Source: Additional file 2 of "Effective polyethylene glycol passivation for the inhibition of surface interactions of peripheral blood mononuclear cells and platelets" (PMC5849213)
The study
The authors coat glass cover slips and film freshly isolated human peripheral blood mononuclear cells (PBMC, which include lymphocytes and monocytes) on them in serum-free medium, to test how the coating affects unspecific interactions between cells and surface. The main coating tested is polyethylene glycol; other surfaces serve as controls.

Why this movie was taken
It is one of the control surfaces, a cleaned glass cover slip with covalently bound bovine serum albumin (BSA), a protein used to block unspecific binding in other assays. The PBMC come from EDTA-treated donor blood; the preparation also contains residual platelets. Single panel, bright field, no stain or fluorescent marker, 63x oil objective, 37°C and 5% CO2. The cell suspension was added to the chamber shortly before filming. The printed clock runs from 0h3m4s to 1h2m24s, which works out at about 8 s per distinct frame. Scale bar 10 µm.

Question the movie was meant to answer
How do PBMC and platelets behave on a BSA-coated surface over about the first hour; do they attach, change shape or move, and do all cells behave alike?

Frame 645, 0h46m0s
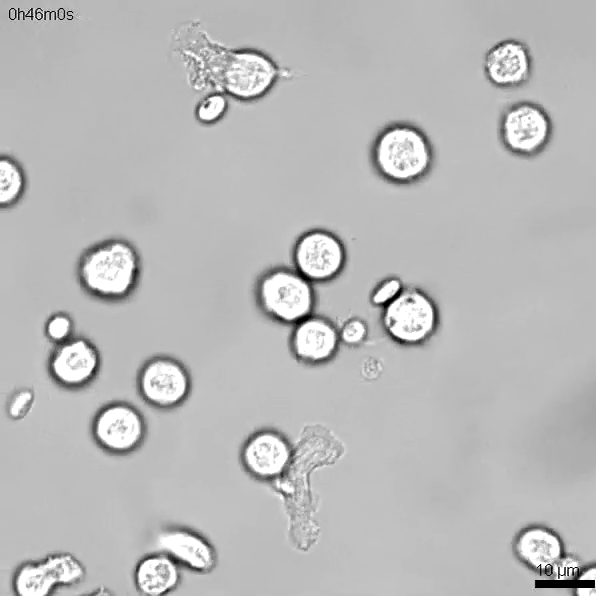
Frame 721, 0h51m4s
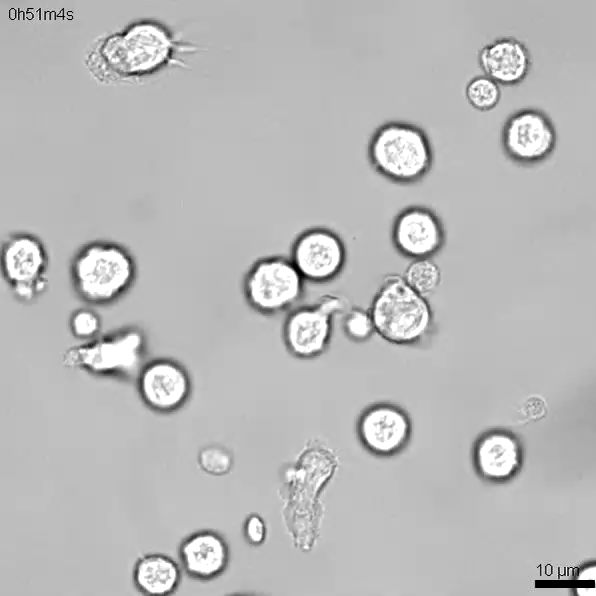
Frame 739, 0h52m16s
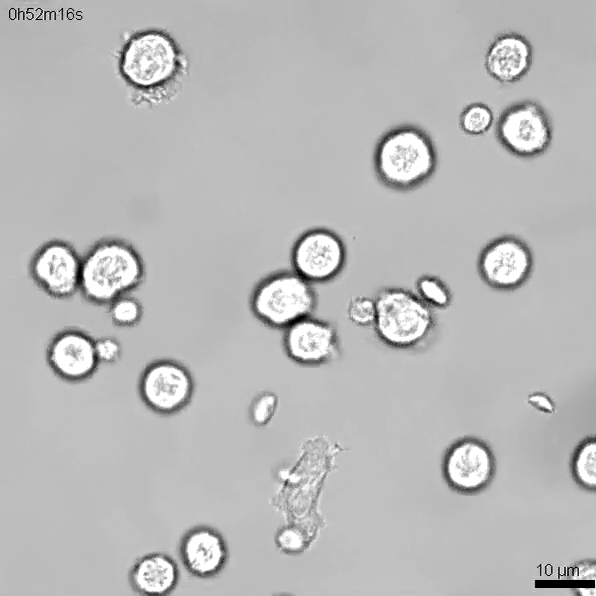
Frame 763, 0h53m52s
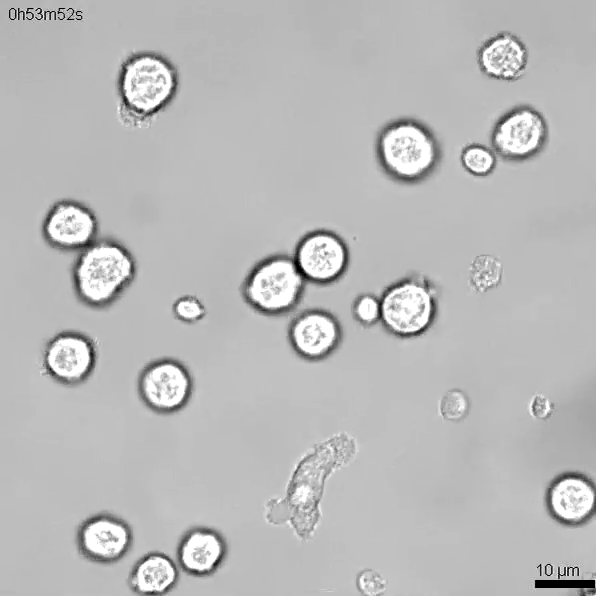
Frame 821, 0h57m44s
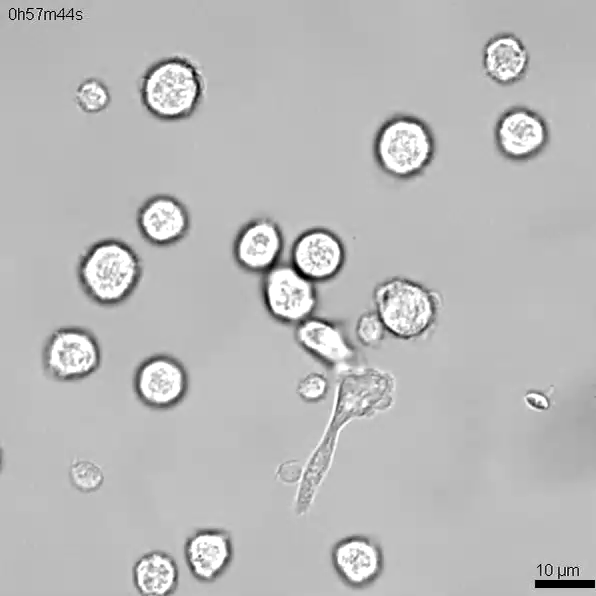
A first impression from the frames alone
One drifting probable platelet may visit three leukocytes in turn, and each deforms at or soon after the contact. Seen: a small bright body sits against a round left cell at 45m28s-47m4s. That cell is elongated by 48m32s and branched at 51m4s, then rounds. The body has left by 53m52s. A similar body appears nearer the cluster at 55m36s and touches the lowest cluster cell at 57m12s; that cell is elongated by 57m44s. A body then lies at the lowest large cell's front, where one corner is drawn to a point at 1h0m8s-1h0m40s. Positions in the sheets fit a single body drifting about 6-7 µm/min, but its identity across gaps of about 100 s is inference. Platelets are known to bind leukocytes through P-selectin and PSGL-1 and to release chemokines, so a resting-looking platelet might act as a mobile local trigger. The third amoeboid cell also had a probable platelet against it at 32m16s, before it branched by 33m28s. Against this: earlier deformations (about 14 and 24 min) show no such contact, the lowest large cell reached the cluster cell at about the same time, and a platelet near the cluster at 42 min caused no change.

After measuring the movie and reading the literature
One drifting platelet visits cells; no triggering shown
A single platelet-sized body really does drift from one white blood cell to the next, but in this one movie the shape changes were not clearly more common after such contacts than chance, so contact is not shown to trigger them.

What cannot be tested here comes first: nothing is labelled and nothing is blocked or depleted, so cause and mechanism stay open. What can be tested is identity and timing.

Identity holds. One small unspread body, about 3 µm across its bright core, was linked every 8 s from frame 631 to the end with 2 of 131 frames missing and one frame with a close competitor. Its size and tumbling disc shape fit a platelet. It lingers at the left small cell, lies against a large round cell that the first reader missed, drifts about 36 µm in 5 min to the lowest cluster cell, passes along the migrating large cell and leaves.

Three of the four visited cells then change shape. The left cell protrudes about two minutes after first contact. The cluster cell protrudes 24-32 s after contact, on the contact side, as the large cell's front arrives at the same place. The large cell, already migrating, has a raised corner drawn into a stalk that ends at the body for about 32 s and retracts on parting, probably brief adhesion. The round cell does nothing.

Timing does not establish a trigger. For the two active small cells, 5 of 10 separate deformation episodes followed a small-body contact within 64 s, where circular shifts give 3.4 (P = 0.20), and 4 of 9 within 128 s against 3.8 (P = 0.59). Forward, 1 of 4 contact onsets was followed by deformation, no better than the base rate of about 0.3, and 0 of 2 on a right-hand round cell. Episodes at about 25 and 42 min on the left cell began with no small body touching, and it blebs from 9 to 22 min.

Evidence the other way must be stated. Counting every run separately gives 10 of 18 against 6.0 (P = 0.044), and both cells are deformed more often during contact (20 of 61 frames against 13.5 expected, P = 0.19). Runs within an episode are not independent, and active cells may also catch platelets, as one seems to on PEG. Two cells in one movie cannot exclude a modest effect.

The paper reports spreading and static cells and non-spreading platelets, not these contacts, in the passages and in Figures 6 and 7. Platelet-leukocyte binding is well known. Best reading: intrinsic shape changes in a motile subset, met by a drifting, briefly sticky platelet.

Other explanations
1. Contact triggers protrusion locally: about 12%. For: 24-32 s delay at the cluster cell, contact-side protrusions, the unmerged P = 0.044. Against: merged P = 0.20 and 0.59, 1 of 4 forward at a base rate near 0.3, contact-free episodes. Mechanism (P-selectin/PSGL-1, chemokine) untested.
2. The large cell's front provoked the cluster cell: about 15% for that one event, overlapping with the main explanation. For: it reaches the protruding side at 811-821. Against: the same cell protrudes at 715 without it.
3. Active cells catch and hold passing platelets (reverse order): about 20%, compatible with the main explanation. For: more contact while deformed, tail-held body on PEG. Against: the body also lingers at round cells.
4. Several bodies instead of one: under 5%.
5. Focus artefact: shift at about 623-645 precedes both onsets; focus is stable at them.

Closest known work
Nearest opened: PMC6255980 (passages), a review: platelets bind leukocytes through P-selectin/PSGL-1, which also signals, and a small number of transient platelet-neutrophil contacts occur without inflammation. Same: brief contacts. Differs: mainly neutrophils and activated platelets. Left as new: only the followed path of one body over four mononuclear cells; no effect shown.
PMC6421767 (opened, passages): platelet-lymphocyte binding by flow cytometry, associated with altered immune response. Differs: no live shape changes in the passages read.
PMC6746844 (not opened, abstract): activated platelets cause monocyte tissue factor exposure within five minutes through P-selectin; no shape readout in the abstract.
PMC4328143 (not opened, abstract): contractility fluctuations trigger a stochastic switch to amoeboid motility in zebrafish progenitors; other cell type.
PMC7028084 (not opened, abstract): T-cell blebbing after partial loss of Arp2/3 activity; different cause.
No report of one platelet triggering leukocytes in sequence appeared in 6 searches.

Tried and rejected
Body track first started at a wrong position, redone. First cell-tracking run stopped with an error, rerun in a check. In a check 'restLymph' covered 12% of frames of another cell, 'R2' found nothing, 'bigL' jumped to the left cell: not used. 'Cup' jumped to the central amoeboid cell that becomes the lowest cluster cell; used in a check from frame 401 only, with positions printed and the first 24 contact frames drawn as a check. 'R1' is the right round cell. A check uses 27 track fragments of fewer real cells. Results depend on choice: merging runs moves P from 0.044 to 0.20 at 64 s. No correction was made for testing several windows. Contact scoring misses a body when its outline merges with the cell or is out of focus, and can mistake a bleb for a body.

